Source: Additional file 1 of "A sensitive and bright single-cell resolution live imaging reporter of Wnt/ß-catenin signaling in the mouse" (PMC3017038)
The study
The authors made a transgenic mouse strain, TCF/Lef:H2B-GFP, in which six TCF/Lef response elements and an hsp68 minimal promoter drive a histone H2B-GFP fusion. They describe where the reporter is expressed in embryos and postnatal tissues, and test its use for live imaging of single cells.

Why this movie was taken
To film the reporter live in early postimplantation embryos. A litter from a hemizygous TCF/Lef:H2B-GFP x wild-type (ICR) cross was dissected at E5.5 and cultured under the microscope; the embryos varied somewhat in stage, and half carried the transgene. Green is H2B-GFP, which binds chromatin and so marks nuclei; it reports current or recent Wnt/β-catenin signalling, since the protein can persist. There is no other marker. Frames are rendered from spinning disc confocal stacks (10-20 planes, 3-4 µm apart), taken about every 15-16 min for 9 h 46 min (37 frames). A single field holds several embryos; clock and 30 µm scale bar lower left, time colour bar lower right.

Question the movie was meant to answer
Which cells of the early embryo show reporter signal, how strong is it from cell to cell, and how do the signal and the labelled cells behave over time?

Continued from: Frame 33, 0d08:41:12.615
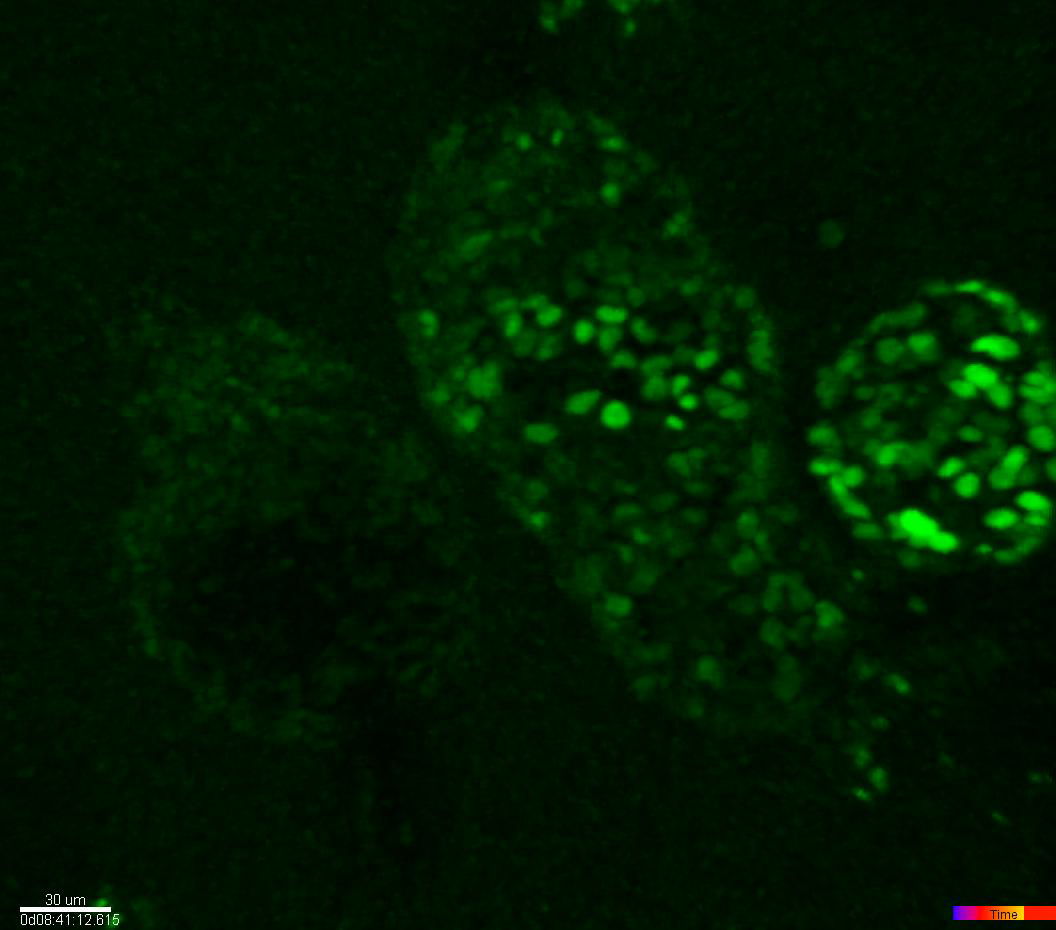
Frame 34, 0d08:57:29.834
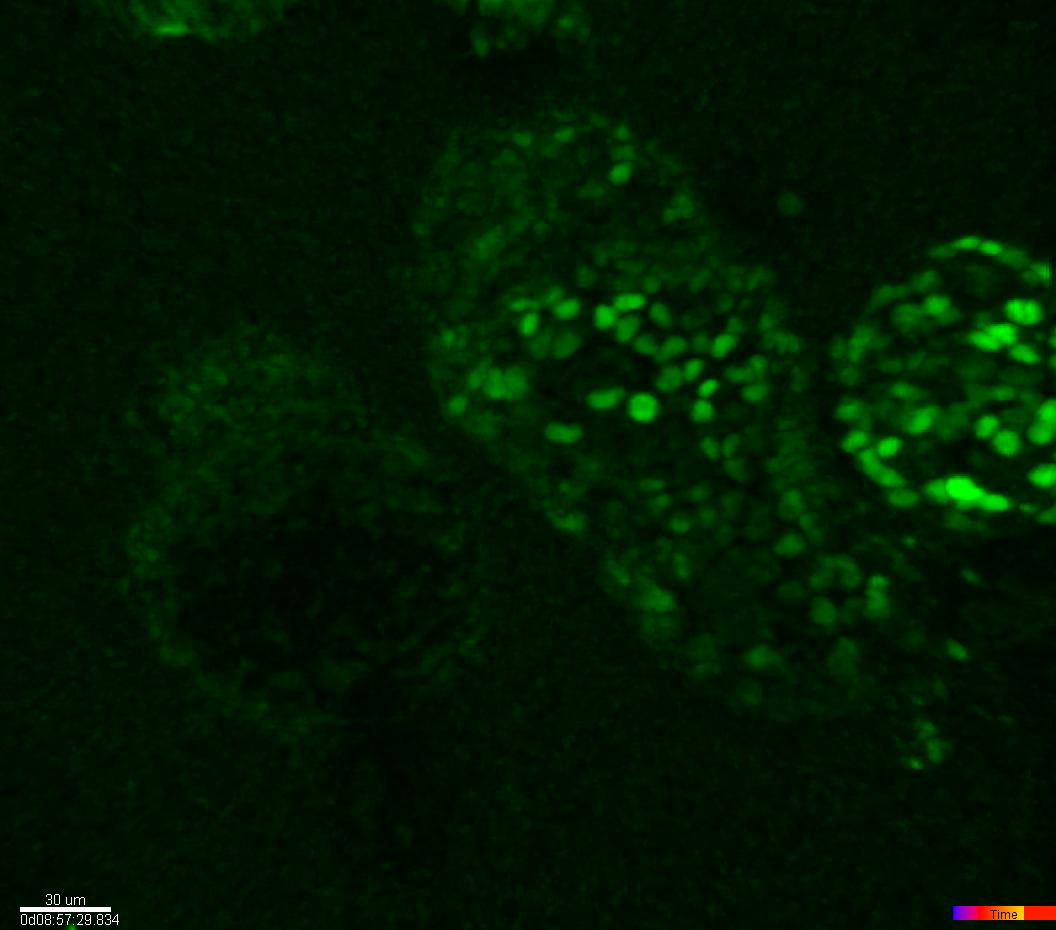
The latest dividing cell at the border of the reporter-rich middle appears to be leaving mitosis. The lower of its two chromosome sets, a compact bar 16 minutes ago, is now a rounder body about 5 µm across, consistent with decondensing chromatin in a rebuilding nucleus. Its likely sister, about 7-8 µm away, is still narrower. Both keep the H2B-GFP they inherited.

Just below, the dim patch formed by the daughters of the 8 h 09 min division resolves into two slim, parallel nuclei about 6 µm apart, so this is a view of existing sisters rather than a new division. In the narrower half an irregular nucleus becomes two stacked lobes; this could be a division, but no plate came first and that half swings farther than the middle, so overlapping nuclei are equally plausible.

In the smallest embryo, one bright elongated interior nucleus becomes shorter and two-lobed. The lobes lie along its former long axis, which fits a cleft nucleus or overlap better than anaphase. The embryo drifts about 15 µm, yet its flattened rim nuclei and strong-weak mixture persist, with no sign of spreading Wnt reporter activity.

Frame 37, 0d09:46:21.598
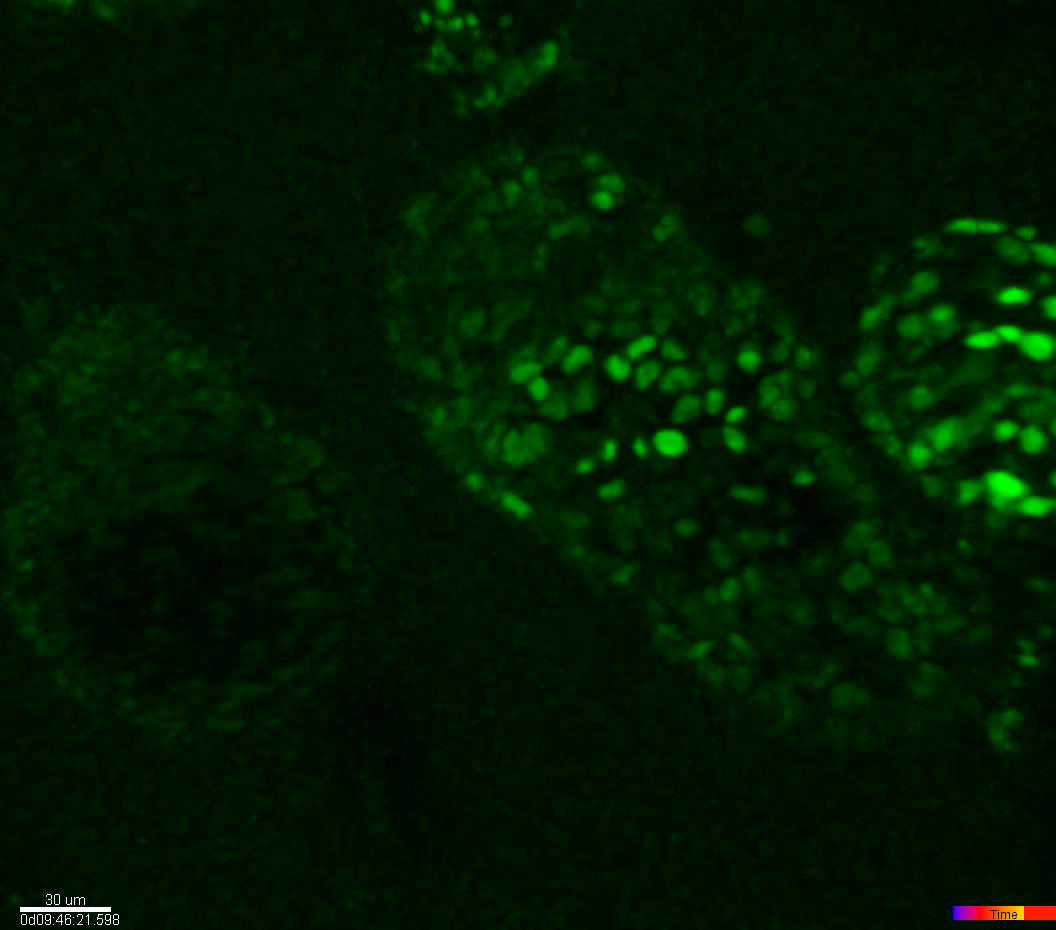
Labelled cells in the large embryo are still dividing as the recording ends. In the narrower half, an irregular, bright nucleus at the outer edge at 9 h 14 min gives way by 9 h 30 min to two sharp, parallel bars about 6 µm apart, as in early anaphase; tilt then makes the daughters hard to trace. In the middle region, one member of the long-lived mid-embryo pair finally divides: the oval nucleus beside the brightest round one is replaced in the last interval by two short bars about 10 µm apart, flanking its expected position, which fits late anaphase or telophase. Its partner stays whole, so if they are sisters their cycles have drifted apart.

The daughters of the 8 h 09 min division move from about 6 to 19 µm apart, probably as other cells come between them or as the embryo tilts. A flattened rim nucleus looks bright from 9 h 14 min; it sits beside the same weaker neighbour as the long-lived bright edge nuclei, so it is probably one of them back in view.

The smallest embryo keeps its strong-weak mixture, and the faint embryo stays faint while drifting about 45 µm. Over nearly 10 hours, inherited label and cell-to-cell differences are clear; spreading Wnt activity is not.

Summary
In these mouse egg cylinders, Wnt ligands stabilise β-catenin, which activates TCF/Lef sites driving H2B-GFP. The stable fusion stays on chromatin, so nuclei record recent signalling and pass that record on at division. From the first frame, reporter level differs between embryos and between neighbouring cells, and these differences largely persist. The brightest embryo leaves the field by 2 h 27 min. In the large embryo, nuclei around its middle that can be followed one by one become roughly twice as bright between about 1.5 h and 5 h, then level off. The study's companion tracking movie treats these as visceral endoderm cells. The smallest embryo keeps a mixture of strong and weak cells, with flattened rim nuclei that are probably visceral endoderm.

Labelled cells keep dividing. In the smallest embryo chromosome sets separate by 5 h 09 min and again at the rim by 5 h 42 min. The large embryo shows clear or probable divisions near 2 h 59 min, 3 h 48 min, 5 h 26 min, 5 h 58 min, 6 h 14 min, 6 h 31 min (two neighbours), 7 h 03 min, 7 h 20 min, 7 h 52 min, 8 h 09 min, 8 h 41 min, 9 h 30 min and 9 h 46 min.

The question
The movie answers this partly. Reporter signal appears in many cells of the labelled embryos, from faint to very bright, often side by side (0 h, 4 h 37 min, 7 h 20 min). Another embryo stays uniformly faint and may lack the transgene. Individual cells keep their label, and it passes to both daughters (4 h 53–5 h 09 min; 5 h 26–5 h 42 min). Mid-embryo cells of the large embryo brighten together, much more than the smallest embryo's nuclei; this fits reporter build-up, but a change of depth cannot be excluded. No wave spreads from cell to cell. Axis, and the tissue of most other cells, remain inferred without a second marker, and persistent H2B-GFP cannot show which cells are signalling now.

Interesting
1. Two exceptionally bright cells sit together at the large embryo's edge. One shows a chromatin ring at 5 h 58 min and two bars about 9 µm apart at 6 h 14 min, while its partner stays whole. They could be sisters that inherited a strong earlier signal and now cycle out of step. The division is fairly certain, their kinship is not. Shorter frame intervals and lineage tracing from implantation would test this.

2. The brightening nuclei concentrate around the large embryo's middle, beside a weakly labelled gap. This could be visceral endoderm near the epiblast–extraembryonic border starting to respond to Wnt. The pattern is moderately certain; the cause is not. A second, constitutive nuclear label to correct for depth, with a destabilised reporter, would test it.

3. Divisions bunch in this group: in the companion tracking, 10 of about 16 followed cells divide within 9.5 h, seven of them between 5 h 26 min and 7 h 20 min. In other work, E5.5 embryonic visceral endoderm shows a coordinated burst of divisions linked to anterior visceral endoderm migration (PMC6553843). Bunching here could be the same process, or chance in one embryo. Several embryos with a ubiquitous nuclear label, compared with randomised division times, would decide.

